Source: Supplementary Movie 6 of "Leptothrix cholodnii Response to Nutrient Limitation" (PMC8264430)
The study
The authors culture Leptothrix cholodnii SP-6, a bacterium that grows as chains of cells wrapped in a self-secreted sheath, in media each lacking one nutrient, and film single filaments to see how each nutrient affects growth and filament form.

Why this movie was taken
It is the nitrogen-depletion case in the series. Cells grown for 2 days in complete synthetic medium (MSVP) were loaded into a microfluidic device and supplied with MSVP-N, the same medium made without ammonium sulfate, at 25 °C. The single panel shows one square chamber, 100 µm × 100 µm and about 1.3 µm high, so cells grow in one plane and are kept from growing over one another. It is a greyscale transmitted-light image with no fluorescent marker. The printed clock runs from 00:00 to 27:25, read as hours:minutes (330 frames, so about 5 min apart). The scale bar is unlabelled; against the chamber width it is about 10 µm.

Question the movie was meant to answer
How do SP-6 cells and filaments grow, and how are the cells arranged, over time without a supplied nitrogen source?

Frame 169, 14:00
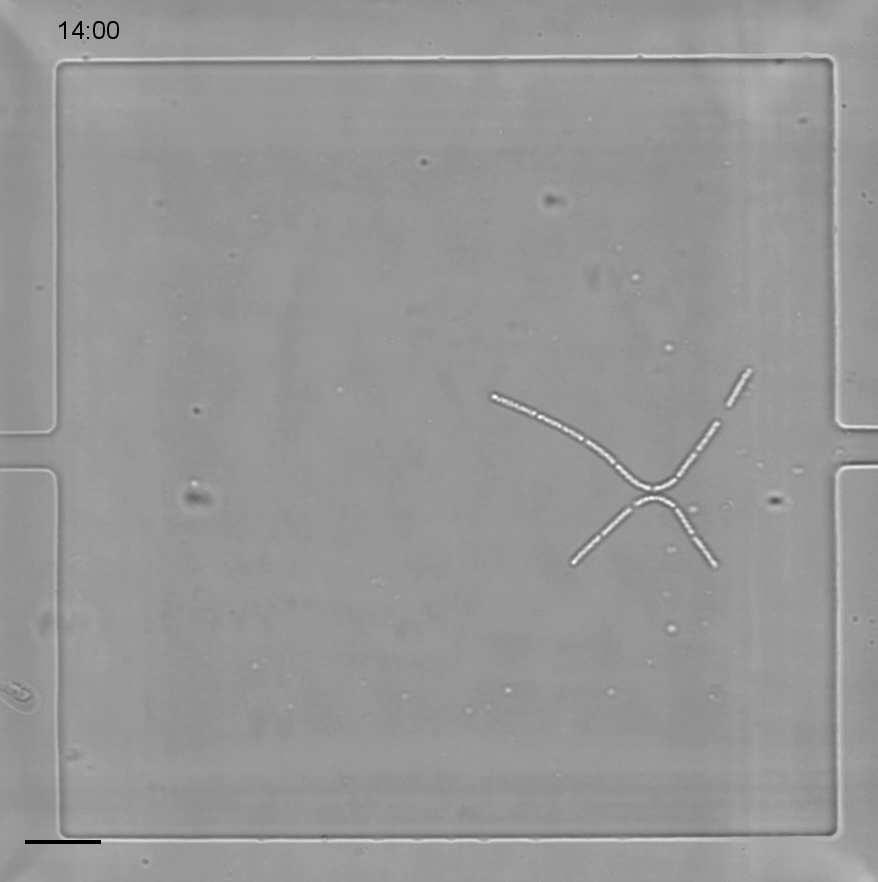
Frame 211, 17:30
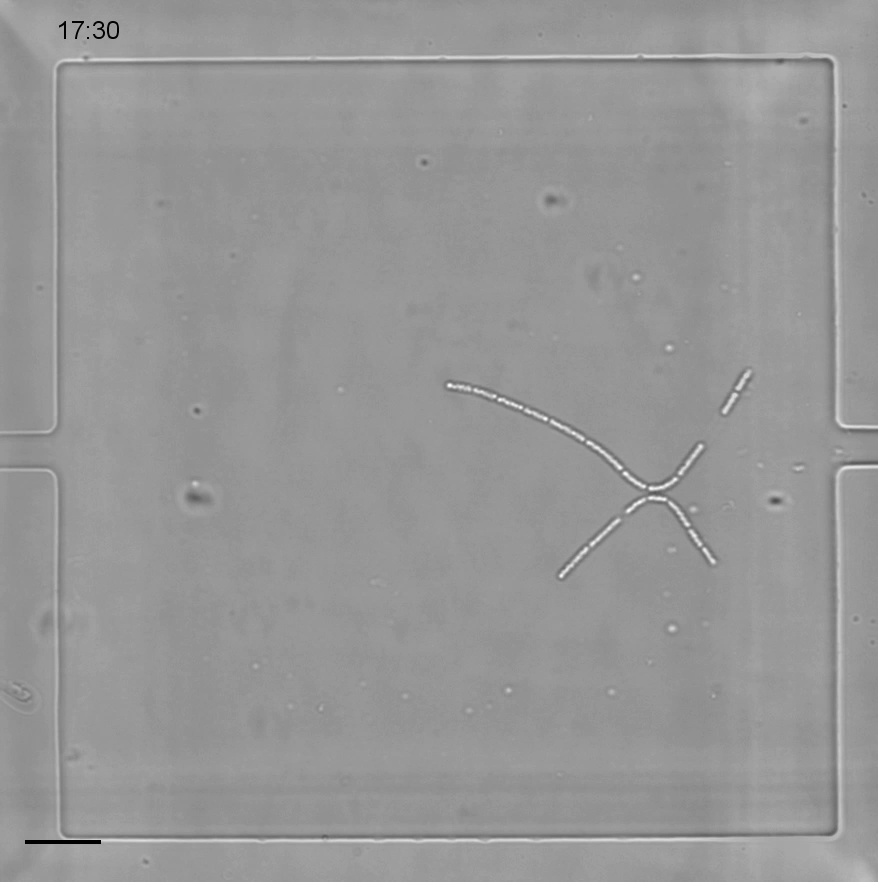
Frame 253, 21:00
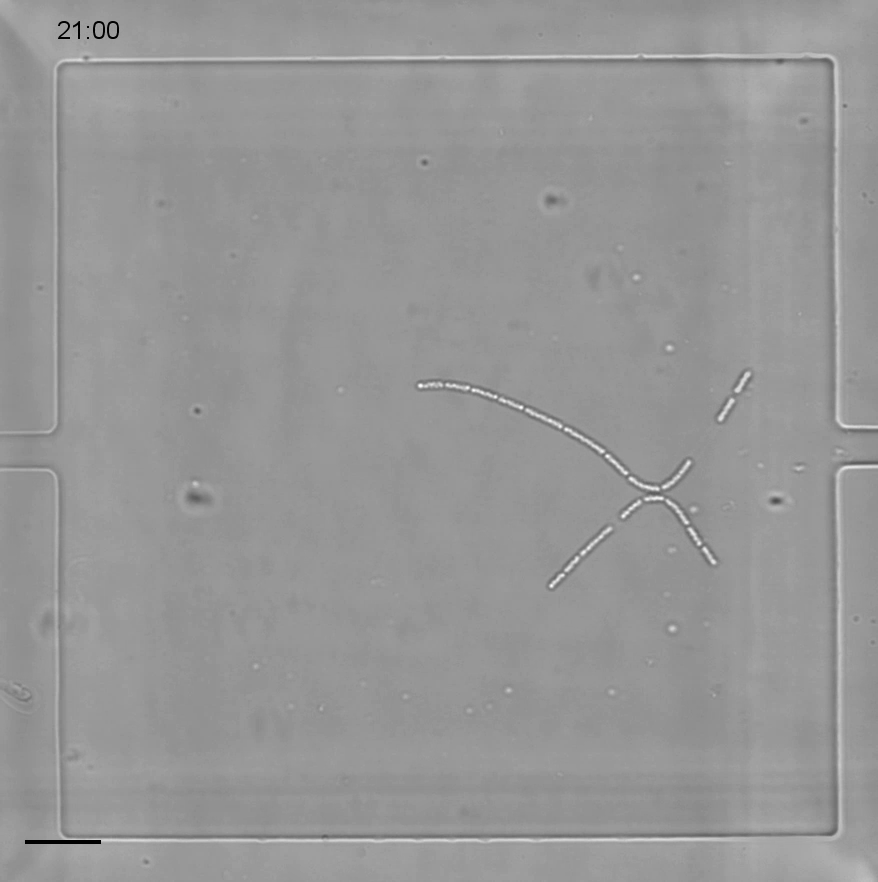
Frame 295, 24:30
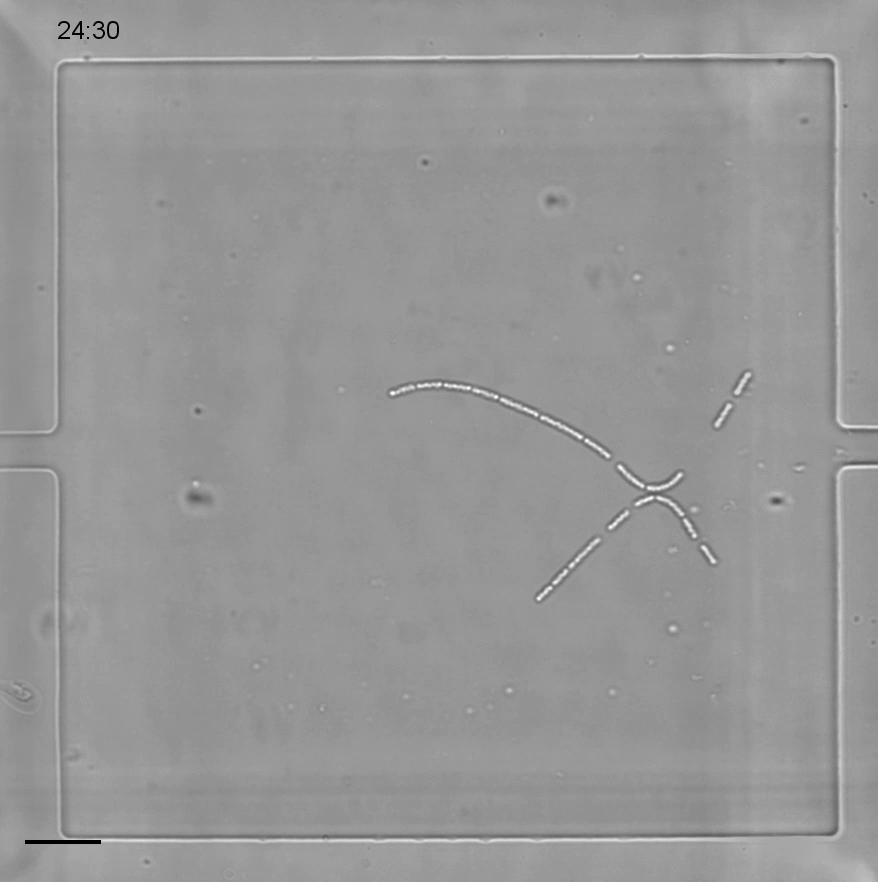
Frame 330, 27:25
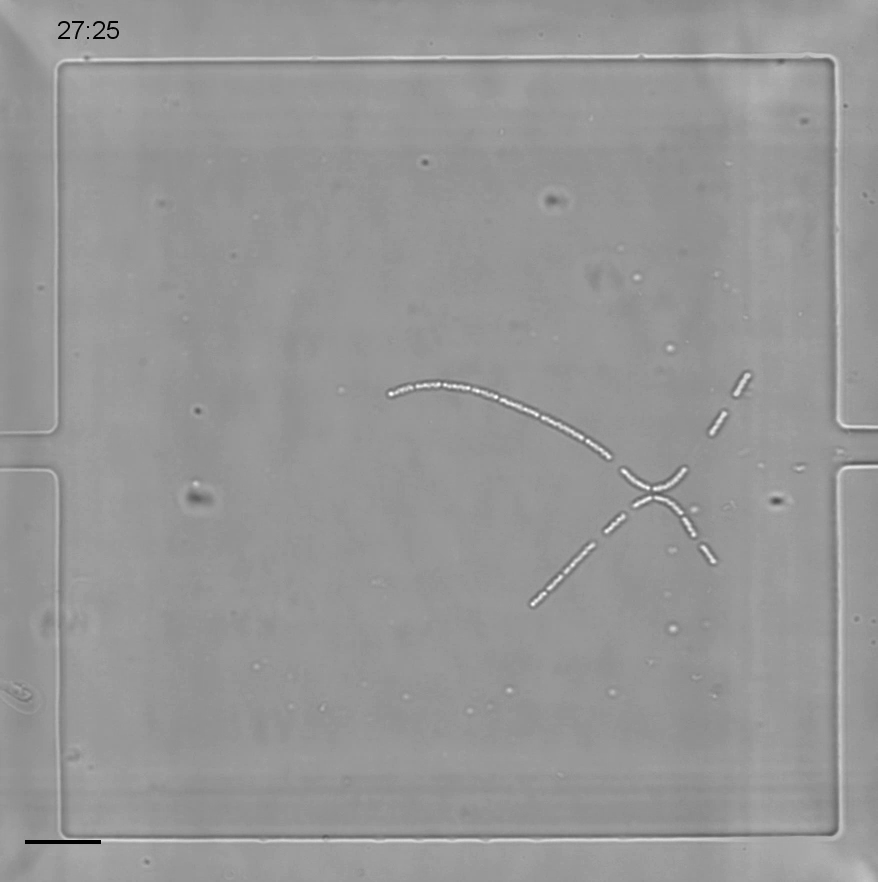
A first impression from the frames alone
Cell groups shuttle back and forth along the filament after growth has almost stopped. Frames (as measured in the notes): after about 17:00 roughly a quarter of five-minute steps go backward, and the gap swings between about 6.4 and 8 µm while cell length hardly changes. Growth alone can only push cells apart. The shorter filament does not move in step, which argues against a shared flow or stage pulse. Inference: cells slide in a partly empty sheath, driven by elastic stick-release, local pressure changes, or an active motility that appears or is unmasked under nitrogen limitation. The background does not predict reversing movement inside a sheath.

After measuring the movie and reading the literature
Separated cell groups slide back and forth in sheath
In this movie all four cell groups that became separated by gaps in two Leptothrix filaments slid backward as well as forward along the filament, and about half of the separated groups measured in three other nutrient-limited movies did so too, so it is not special to missing nitrogen.

What drives this motion is untested: no killed cells, stopped flow or faster imaging exist in these movies. What is seen is firm but narrow.

Leptothrix grows as a chain of cells in a common sheath. In the nitrogen-free movie two filaments develop gaps. All 4 of 4 gap-separated groups move backward as well as forward. In the long filament the roughly 40 um arm moves as one piece (r 0.96-1.00) with a step SD of 0.29 um per 5 min at its trailing edge; the attached outer end has 0.07 um. The gap goes 8.2, 6.6, 8.0, 6.3 um after frame 265. Wall movement does not explain it, and a reversal is visible by eye.

The reader's timing needs correcting. Motion starts near frame 140 in the long filament, around gap opening, while growth is slow but continuing. The short filament also shuttles, only weakly in step (r 0.20-0.26). Its jitter starts while its gap is still narrow, so separation is a likely but not proven trigger.

Nitrogen is not the cause. Two-way shuttling occurs in 3 of 3 other gapped movies, though in 6 of 11 groups only: phosphate-free 3 of 7, vitamin-free 2 of 3, carbon-free 1 of 1. In the carbon-free filament the free group has SD 0.143 um and the anchored one 0.012 um. The full-medium movie is not a clean negative, since 1 of 2 gap-free chains slides both ways around a collision.

Passive sliding in a tight tube is my best explanation, at about 0.5. The long arm's steps have almost no memory (-0.05) and its mean squared displacement rises nearly linearly for 15 min. Against it, step memory elsewhere runs from -0.48, as if tethered, to +0.45, as if driven. The long arm also drifts outward about 10 um, roughly 4 SD more than an unbiased walk gives. Two phosphate-movie groups move together across a gap (r 0.91), which allows a pressure or fluid effect. Motility is not excluded.

The paper describes gaps and continued elongation; Figure 2A draws one slow reversal in carbon-free medium without comment. Supplementary Figures 4A, 5B and 6A show the nitrogen case but could not be opened, and the 2020 paper was not available. What seems left as new is the short-interval shuttling and its count across media. It is a real, ordinary-looking effect of loose cells in a tube, of modest interest.

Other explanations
1. Active motility, 0.17. For: net outward bias; directed run and turnaround in MSVP-C; positive step memory in some groups. Against: no step memory in the long arm. Not testable here.

2. Flow or pressure fluctuation as main driver, 0.18. For: r 0.91 between two MSVP-P groups across a gap (also compatible with fluid coupling in the sheath); r about 0.25 between filaments here. Against: attached cells and debris still; r 0.02 in MSVP-V.

3. Elastic stick-release or tether, 0.10. For: negative autocorrelation and flat MSD in several groups; the long filament is bent. Against: nearly straight MSVP-V and MSVP-C filaments move too.

4. Drift, focus or tracking error, under 0.02.

5. Nitrogen-specific behaviour, 0.03: contradicted by 3 of 3 other gapped media.

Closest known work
Nearest opened: PMC8264430 (source). Same filaments and gaps, and one slow reversal drawn in MSVP-C. Left as new: 5-min back-and-forth steps, rigid-group motion against still attached cells, and the count across media.

PMC5037351 (opened): moving multicell ensheathed fragments of Leptothrix OUMS1, driver unknown; whole fragments in liquid, not cells in a fixed sheath.

PMC3060100 (keyword passages only): L. ochracea leaves empty sheaths; no reversal in the passages read.

PMC12820085 (abstract only): active movement in 1 um passages.

Kunoh et al. 2020 (tip reversal, gaps) was not found in PMC and not read; it could contain this.

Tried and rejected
Wall-drift explanation rejected. Window-correlation tracking lost the tip after frame 265 and spiked before frame 130; edge tracking replaced it. A between-filament r of 0.91 for frames 150-204 used few valid short-filament points; full-length tracks give -0.06 to 0.29 for 145-204, and up to 0.34 for 265-295. Groups failing the two-way criterion (5 of 11): MSVP-P tl right, tl left, t2 left, t2 right; MSVP-V middle. The claim that gap opening always frees a group is dropped: short-filament onset precedes a wide gap, and the gap-free control chain also slides. A claim of simple Brownian motion in all groups is dropped: step memory ranges from -0.48 to +0.45. Seven searches found no report of reversing cells inside a Leptothrix sheath; titles and abstracts only.

